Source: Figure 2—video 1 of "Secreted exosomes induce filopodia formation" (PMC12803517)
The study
The authors ask whether exosomes, small vesicles that cells release when multivesicular endosomes fuse with the plasma membrane, have any role in filopodia (thin actin-rich protrusions) in cancer cells and neurons. They interfere with exosome formation or release and examine the filopodia.

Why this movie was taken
It compares live B16F1 mouse melanoma cells in three side-by-side panels, labelled in the frames: shLacZ (control shRNA, left), shHrs-1 (middle) and shHrs-2 (right), two different shRNAs against Hrs, an ESCRT-0 protein needed to make the vesicles inside multivesicular endosomes. Cells transiently express tdTomato-F-tractin, which labels filamentous actin. They sit on poly-D-lysine-coated glass and were filmed by widefield epifluorescence with a 60x objective, one image every 30 s for 15 min (about 31 distinct images; the file repeats frames). Contrast is inverted, so darker means more signal; the movie was also de-noised and its brightness/contrast adjusted. Scale bar 10 µm. No clock is printed.

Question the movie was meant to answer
How do filopodia behave over time in control cells and in cells with Hrs knocked down, and do they differ in how many form or how long they last?

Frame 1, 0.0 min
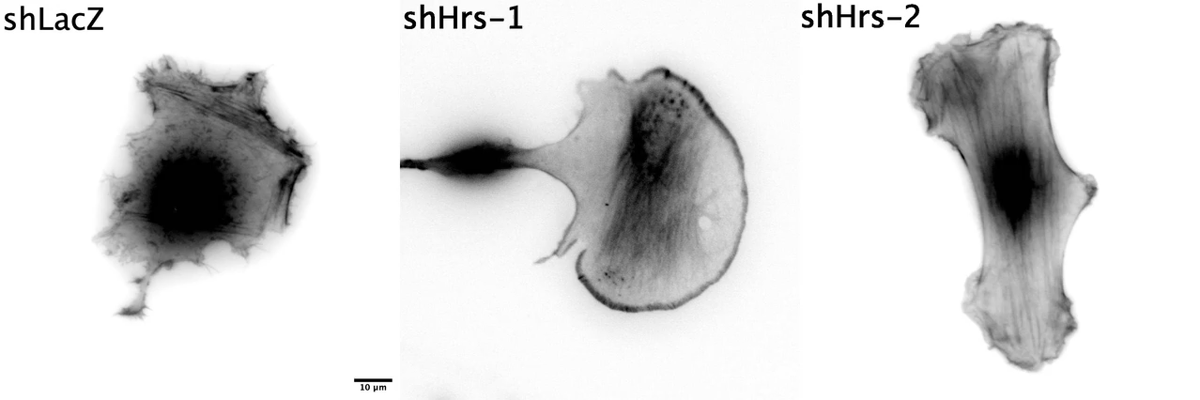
These melanoma cells build their edges from actin, and F-tractin shows where the filaments are. Branched networks push out broad lamellipodia, while parallel filaments, elongated at their tips by formins or Ena/VASP and bundled by fascin, form filopodia that extend, probe and retract. Hrs acts elsewhere, on endosomes, where it gathers ubiquitinated cargo and starts the ESCRT pathway that makes the internal vesicles later released as exosomes. Depleting it tests whether exosomes feed back on filopodia, although Hrs loss can also disturb receptor degradation and so alter signalling to actin.

At the start, the control cell has a ragged margin with many short, spiky projections, thick actin bundles along one side and a thin, branched extension at its lower end. The shHrs-1 cell is polarised like a migrating cell: a fan-shaped lamellipodium with a dense, nearly smooth actin rim, joined by a narrow neck to a thick cell body behind. The slender strands at its rear corner could be retraction fibres rather than filopodia. The shHrs-2 cell is stretched between two ruffled ends, with long parallel stress fibres and smooth, concave sides that suggest tension.

The knockdown cells seem to have fewer fine spikes, but with one cell each, shape and migratory state could explain this. Formation and lifetime cannot be judged from one frame.

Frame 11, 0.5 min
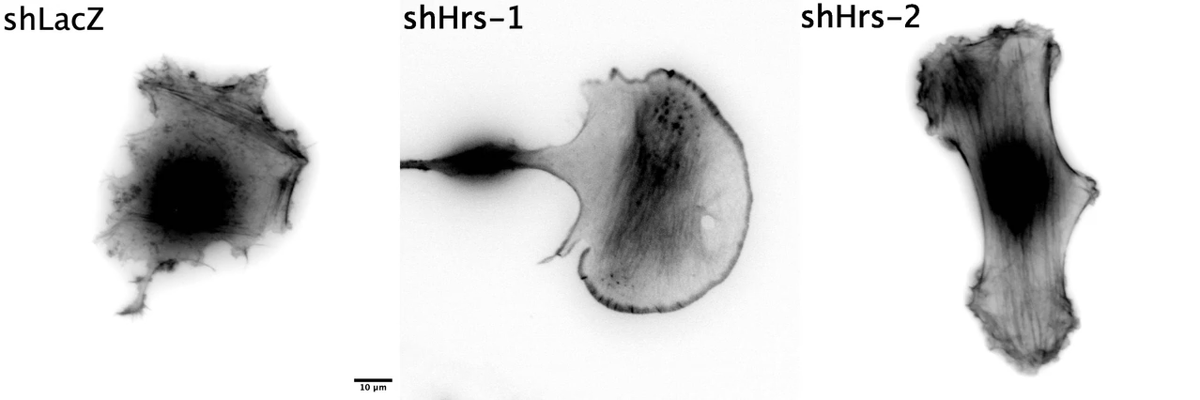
The shHrs-1 cell creeps forward rather than surging in the first 30 s. Its leading edge, neck and cell body all move the same way by about 1 µm, and most of that is a shift of the whole field. Measured against a clear spot inside its lamella, the front gains no more than about 0.3 µm, while the lower flank and the cell body each gain roughly 0.5-0.8 µm. Branched assembly, probably by Arp2/3, is therefore only slightly ahead of retrograde flow here. The dense rim keeps its form, so actin must be turning over there. Its short, dark ribs could be microspikes, parallel bundles embedded in the sheet that barely project.

The shHrs-2 cell refolds its ruffles at the upper end and side corner, while its stress fibres and concave sides hold position. Its darker interior probably reflects focus or illumination, since the whole cell and its halo darken together.

The control cell keeps most of its spikes and its lower extension, with small rearrangements along the lower margin. Thirty seconds is too short to compare filopodial lifetimes, but Hrs depletion does not abolish protrusive ruffling in these cells.

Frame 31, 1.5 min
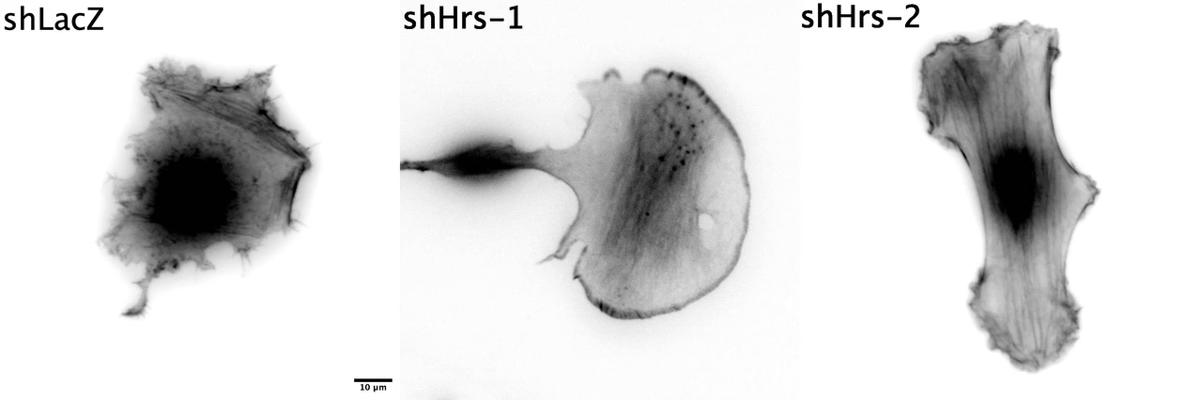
The control cell maintains fine protrusions as well as making new ones. A slender spike beside its sharp side corner stands at nearly the same place in every image from the start, so it has already lasted 1.5 min, and another short spike now projects from the other end of the same edge. These are good candidates for filopodia, probably elongated by formins or Ena/VASP, although a retraction fibre could also persist like this. The branched lower extension persists.

The shHrs-1 cell protrudes mainly sideways. The front of the fan holds its position and its actin rim thins, while the lower flank pushes outward by about 1 µm and keeps its dense, ribbed rim. Actin puncta spread behind the upper front as those near the lower edge fade, so they turn over within a minute; they could be podosome-like cores or actin on endocytic membranes.

The shHrs-2 cell folds and reopens its side-corner ruffle within 30 s without growing obvious long spikes. Its interior lightens again while the stress fibres stay put, supporting a focus or illumination change.

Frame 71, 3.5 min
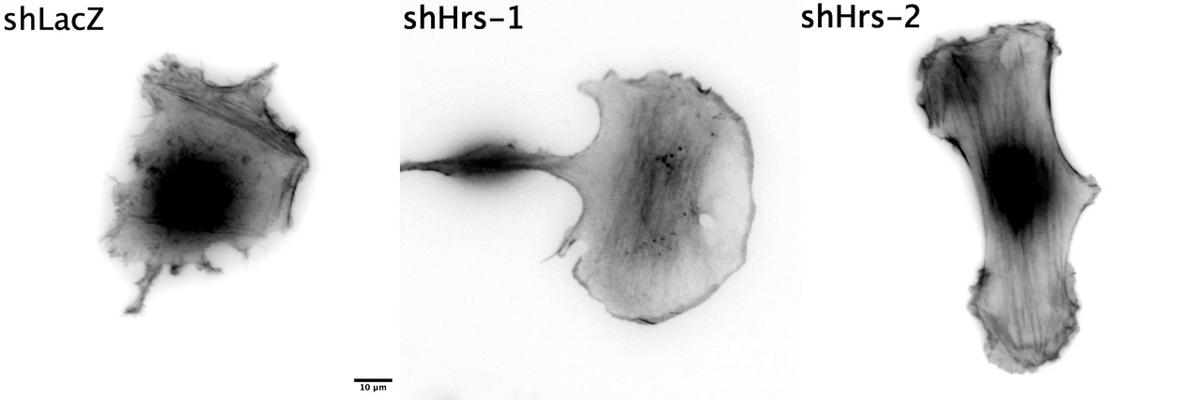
The shHrs-1 cell keeps its broad lamella but loses much of its dense edge actin. The ribbed patches on the upper and lower flanks fade over about two minutes, leaving a thin, more angular rim. The front still gains about 1 µm, while the upper edge turns ragged, so filament assembly has probably become weaker or patchier without stopping.

Its actin puncta shift inward. The scattered upper group gathers into a tight cluster by about 2.5 min, then shrinks to a few spots, while a smaller group appears low in the lamella. Inward movement would suit actin on endocytic vesicles, but successive podosome-like assembly could look similar; a link to Hrs loss is unproven.

The control cell loses the slender spike at its side corner between 3.0 and 3.5 min, after it had stood in every image from the start. One control protrusion, probably a filopodium, therefore lasted about 3 min. The tapered projection at its upper corner, formed in the first minute, persists. The shHrs-2 cell fans out its side-corner ruffle around 3 min and refolds it by 3.5 min, its lower end creeps outward, and a pale veil opens along its lower flank at 3.5 min, without long spikes.

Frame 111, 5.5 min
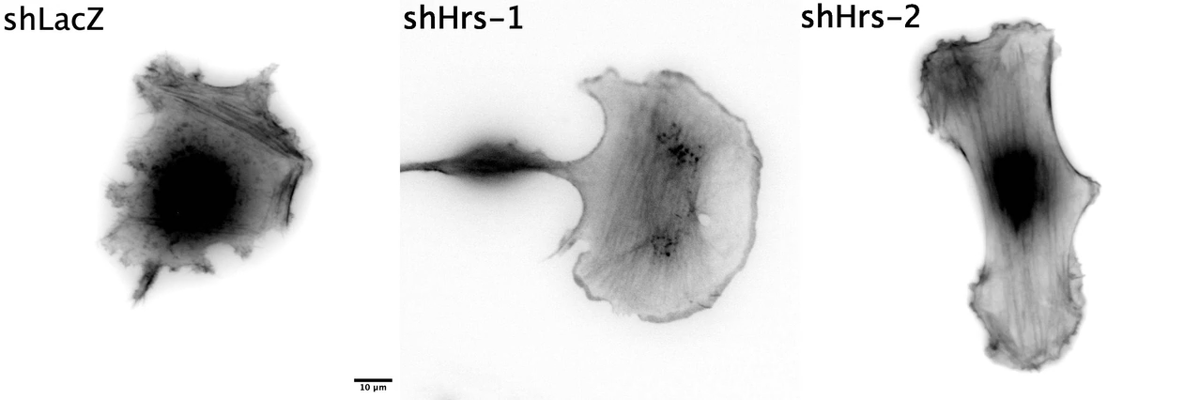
The shHrs-1 cell is rebuilding its actin puncta while its front moves on slowly. The upper cluster fills in again from 4.0 min, the lower group keeps growing, and by 5.0 min a chain of puncta links it to the clear spot in the lamella. A faint actin fibre now runs along this arc toward the lower rear. The upper recovery in place favours repeated local assembly, as in podosome-like cores, over the one-way inward transport considered earlier, although clustered actin-coated endosomes remain possible. The front advances about 1.4 µm in two minutes with a thin rim and no long spikes. The rear strands barely change, which suits retraction fibres.

The control cell's lower extension shortens by 4-5 µm and thickens, suggesting that retraction now outpaces tip assembly. Its upper corner frays into a broader, ruffled edge, and short projections persist around the margin.

The shHrs-2 cell reopens its side-corner ruffle into a smooth fan at 4.5 min, then narrows it by 5.5 min. In the veil on its lower flank, one or two straight actin rods about 3 µm long stand at nearly the same place from 4.0 to 5.5 min, their tips projecting by about 1 µm. They look like microspikes extending into short filopodia, so this Hrs-depleted cell does make them, though not long ones.

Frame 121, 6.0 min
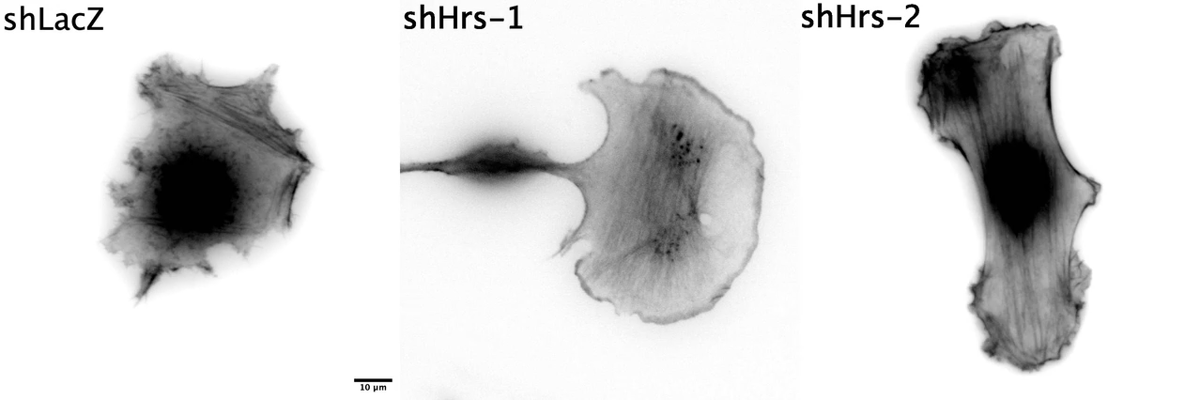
The shHrs-2 cell is remodelling its actin margin while its main contractile framework holds. Its side-corner ruffle crumples into a tighter double edge with a step beneath it, continuing the folding cycle. On its lower flank, the veil widens and the straight, projecting rods give way to several oblique ribs inside the sheet, so the advancing membrane has probably overtaken the short spikes. At the upper corner on the opposite flank, part of the margin draws in slightly, by under about 1 µm, into a shallow arc between two points. A dense F-tractin patch behind this margin darkens strongly. Some of that is the whole-cell brightness shift seen before, which also enlarges the saturated centre, but folded dorsal ruffles could add to it.

The shHrs-1 cell's upper cluster loses some puncta while the larger ones stay distinct. Its front gains about 0.8 µm in 30 s, faster than before, still with a thin rim and no spikes.

The control cell keeps its short spikes, including a straight, hair-like one about 4 µm long that now stands clear on its upper margin. Its lower extension narrows into slender strands, suggesting continued loss or separation of bundled actin.

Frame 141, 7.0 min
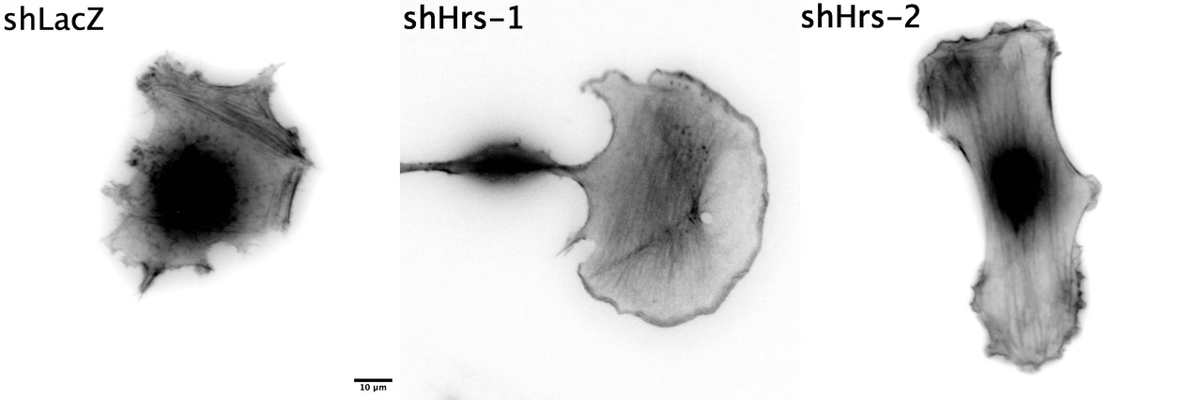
The shHrs-1 cell speeds up as its inner actin reorganises. The front gains about 1.6 µm in a minute without long spikes, while most lower puncta disappear and the upper ones shrink. Where the chain of puncta lay, actin fibres now converge beside the clear spot and run as an arc toward the lower rear margin, probably as filaments are drawn together by myosin II, which is not labelled. Protrusion evidently continues as the puncta disassemble.

The shHrs-2 cell completes another cycle of ruffle collapse and re-extension. Its side-corner ruffle crumples into a compact, actin-dense tuft by 6.5 min, then reopens by 7.0 min as a pale, rounded sheet, as expected when new branched actin pushes out a thin lamellipodium after the old ruffle folds. The margin at its opposite upper corner smooths out again. The F-tractin patch there lightens with the whole cell, so its earlier darkening was probably mostly focus or illumination.

The control cell keeps the hair-like spike on its upper margin, with a smaller neighbour at 6.5 min. At 7.0 min it is faint above a ruffle that has formed at its base, so fading cannot be told from masking. Its lower extension shortens by a further 1-2 µm.

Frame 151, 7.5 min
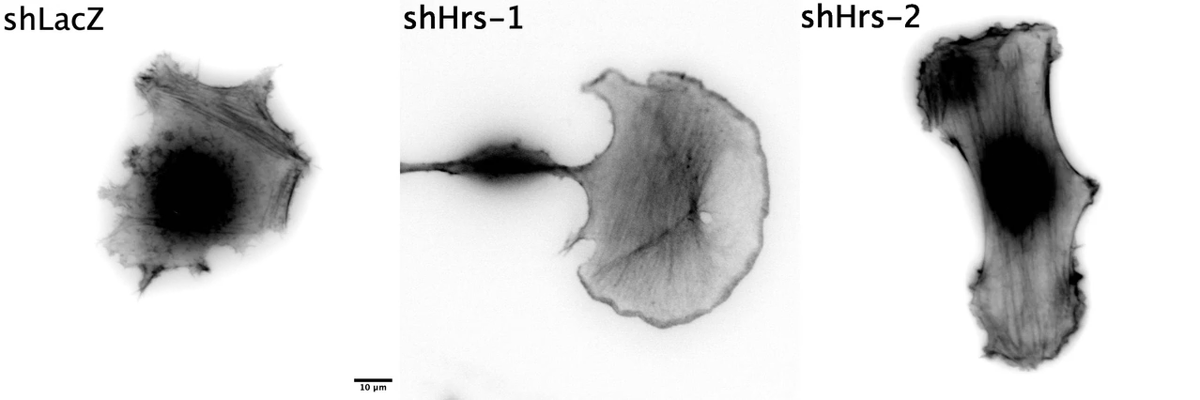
The shHrs-2 cell collapses its side-corner lamellipodium again. The pale, rounded sheet that reopened by 7.0 min has folded within 30 s into a small, actin-dense tuft, so the extended state does not last, probably because the new sheet adheres poorly and is swept back by retrograde flow. The tuft's density fits folded membrane and compacted actin, though the whole cell also darkens as before, so the larger dark centre is not new assembly. Lower on the same flank, a tiny veil shrinks back and leaves a short, thin spike, a possible filopodium or retraction fibre.

The shHrs-1 cell loses most of its remaining upper puncta, continuing their turnover, while the actin fibres converging beside the small clear spot in its lamella form a clearer arc. Its front gains about 0.6-0.8 µm in 30 s and stays spike-free, so it is migrating steadily.

The control cell again shows its hair-like spike at the same place on the upper margin, about 4-5 µm long. It is therefore probably the one seen at 6.0 min, now at least 1.5 min old. The cell keeps its lower extension and short marginal projections.

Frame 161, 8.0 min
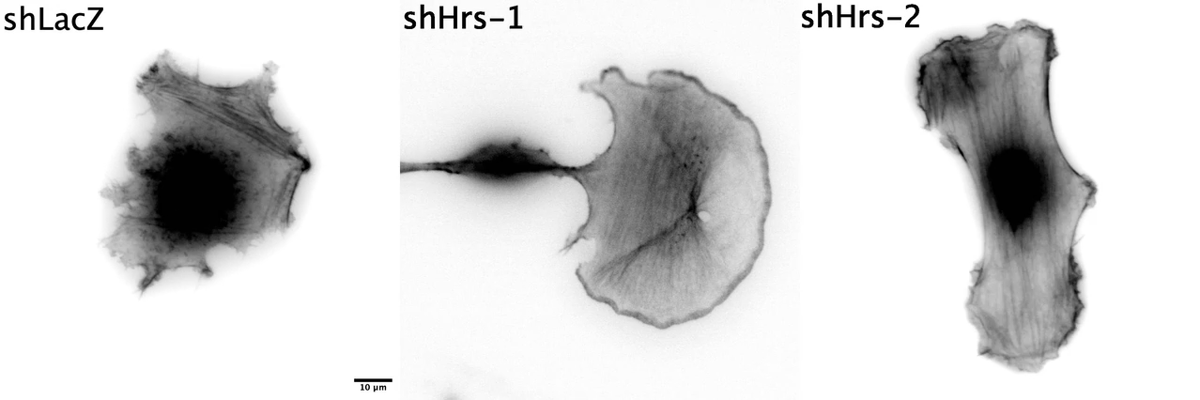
The shHrs-2 cell begins to reopen its side-corner ruffle: the compact tuft loosens, and small pale veils appear above and below the remaining dense fold. New branched actin is probably pushing out thin membrane before the old fold has fully dispersed. A similar veil spreads from the opposite flank, where the margin was a dense, pointed fold, so this renewal is not confined to one corner. The short spike lower on the ruffle's flank survives the 30 s but swings from nearly perpendicular to oblique. A free filopodium could pivot like this, whereas a retraction fibre anchored at its tip should move less, so filopodium is now the likelier reading. The cell's overall lightening again looks optical.

The shHrs-1 cell regains a scatter of upper puncta in nearly the same region, a second refilling that again favours repeated local assembly. Its rim stays spike-free.

The control cell draws its side corner into a compact, actin-dense point and keeps its lower extension.

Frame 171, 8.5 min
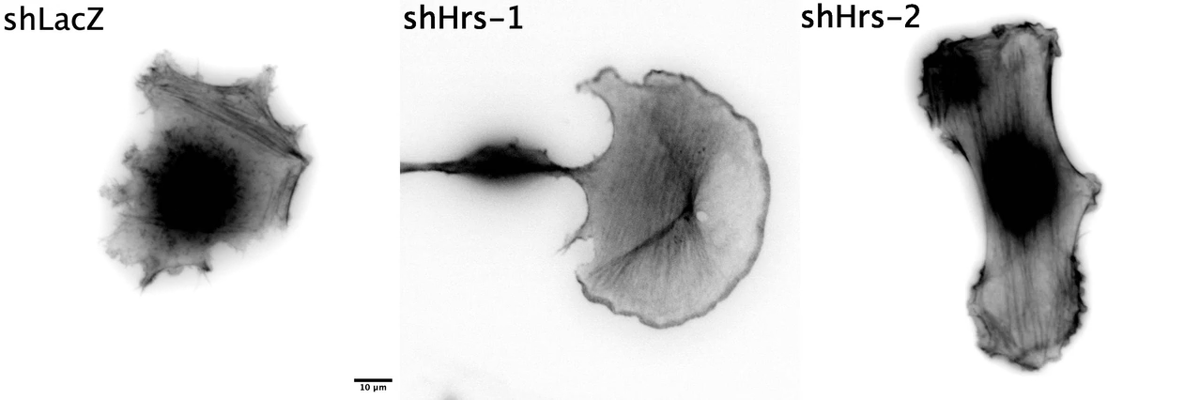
The shHrs-2 cell continues unfolding its side-corner ruffle. The upper veil swells into a rounded lobe about 1 µm farther out, a smaller veil spreads below, and the dense fold remains between them, so branched assembly probably restarts around old compacted actin. A small lobe also bulges from the opposite upper margin. The short spike on the lower flank persists but is fainter, so it has lasted at least a minute. The broad darkening again looks optical.

The shHrs-1 cell shows few upper puncta again, and since this also coincided with a darker image at 7.5 min, a focus or display change could explain part of their coming and going. Its arc of converging fibres is a firmer result: it has gained actin relative to the surrounding lamella through lighter and darker images alike, so filaments are really gathering there. The front gains another 0.5 µm or so.

The control cell loosens its compact side corner, and a short, pointed projection emerges just above it, suggesting renewed local protrusion. The hair-like spike on its upper margin still stands where it was at 6.0 min, so this protrusion has probably lasted 2.5 min.

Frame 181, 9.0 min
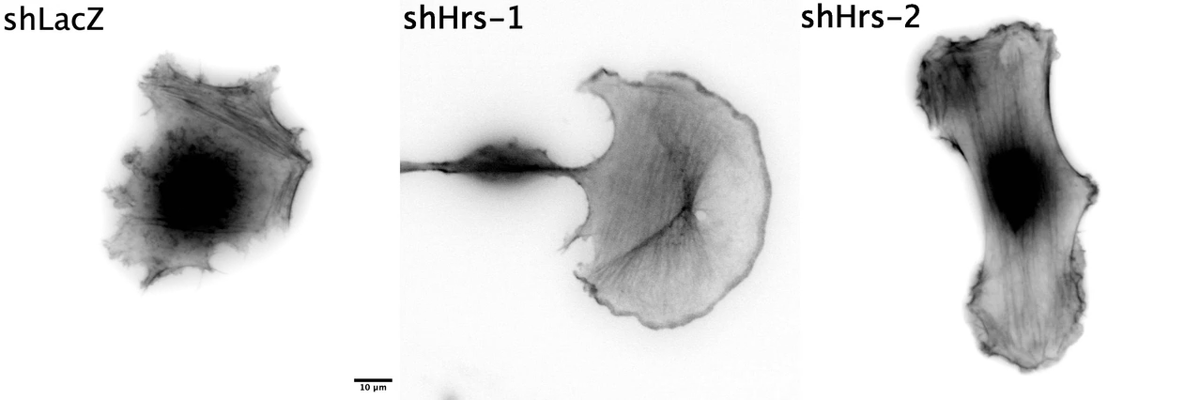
The shHrs-2 cell has again failed to hold its new protrusions. The two side-corner veils fold within 30 s into one crumpled, actin-dense margin, probably because retrograde flow sweeps back poorly attached membrane. On the opposite flank, the small veil beside the dense bundle collapses to a thin, pointed strand, which looks more like a retraction remnant than a new filopodium. The short spike on the lower flank shrinks to a faint stub as a pale veil spreads just below it. It was therefore a distinct protrusion for only about 1.5 min, ended by retraction or by the advancing sheet. The stress fibres stay in place, and the upper patch resolves into streaks as the whole cell lightens, which again looks optical.

The shHrs-1 cell folds its lower rear corner: the margin there crumples within 30 s into a dense, irregular ruffle just where the arc of converging fibres ends, so local pulling may contribute. Its front gains only about 0.2 µm and forms no long spikes.

The control cell tightens small lobes on its ragged side and keeps its short projections, including the hair-like spike on its upper margin.

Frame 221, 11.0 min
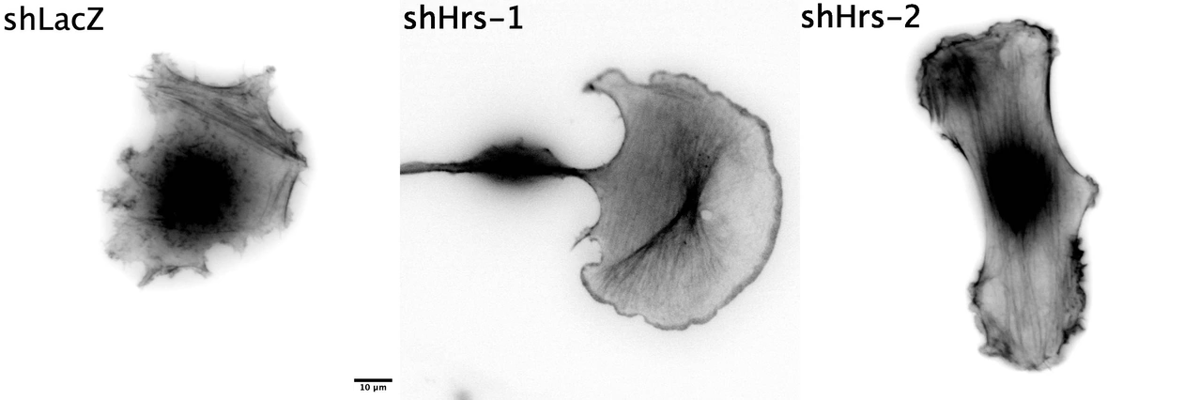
The shHrs-1 cell is migrating, not just drifting. Its front gains about 2.3 µm over the two minutes relative to the clear spot, which keeps its distance from debris lying outside the cell, and the cell body and upper rear margin move forward too. A whole-field shift of about 1.4 µm adds to the apparent motion. The crumpled lower rear corner opens by 9.5 min into a rounded lobe with a thin rim, which persists; branched actin has probably unfolded a stalled ruffle into a sheet. The converging fibres gain actin relative to the lamella up to about 10.5 min, so bundling continues, although the panel's darkening at the end exaggerates it.

The shHrs-2 cell shows one straight rod across its lower-flank veil at 9.5 min, its tip projecting by about 1 µm, then builds dense folds along this flank, probably ruffles stacking as protruding membrane fails to adhere. Its side corner smooths by 10.0 min, puts out a pale veil at 10.5 min and refolds.

The control cell still carries the hair-like spike on its upper margin, so this protrusion has probably lasted 5 min. A second spike stands nearer the upper corner from about 9.5 to 11.0 min. Neither knockdown cell raises obvious long filopodia.

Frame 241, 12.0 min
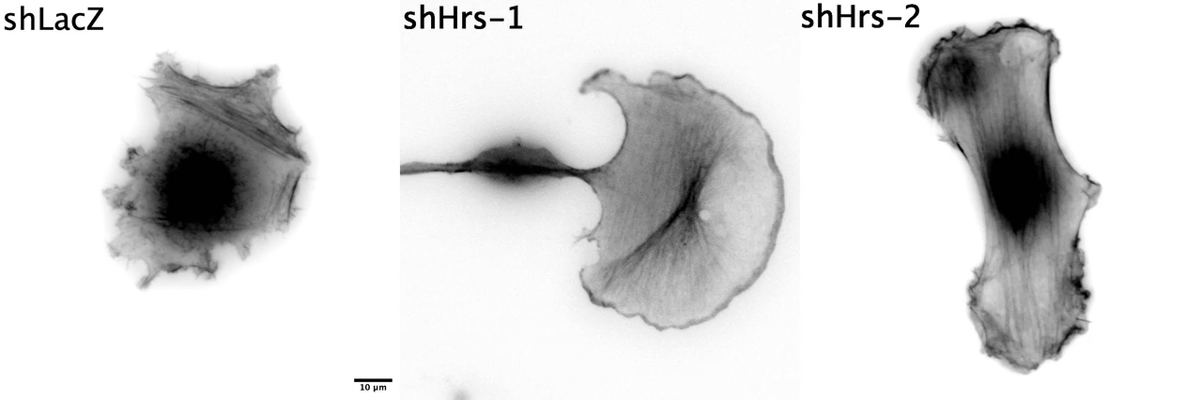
The shHrs-2 cell is loosening the ruffles it had stacked along its lower flank. The dense folds thin over the minute, and a thin spike in the same margin, short at 11.5 min, is a straight rod nearly 4 µm long at 12.0 min with about 1 µm of it projecting, possibly a filopodium or a bundle left as the sheet folds back. Its side corner is compact at 11.5 min, then reopens as a pale lobe, so the cycle of folding and re-extension continues. Hrs depletion leaves this cell able to make short spikes, though still no long ones.

The shHrs-1 cell loses actin signal from the slender strand at its lower rear corner, which fades and shortens, as a retraction fibre would when it detaches or is reabsorbed. Its upper rear tip exchanges a dense knot for a paler edge, and its remaining upper puncta largely disappear. Its front gains only about 0.5 µm beyond the back-and-forth shift it shares with nearby debris, so its advance has slowed.

The control cell spreads small veils at its upper corner and lower extension. The hair-like spike on its upper margin is shorter and paler but still in place, and other fine spikes stand around the margin, so lasting and renewed protrusions coexist.

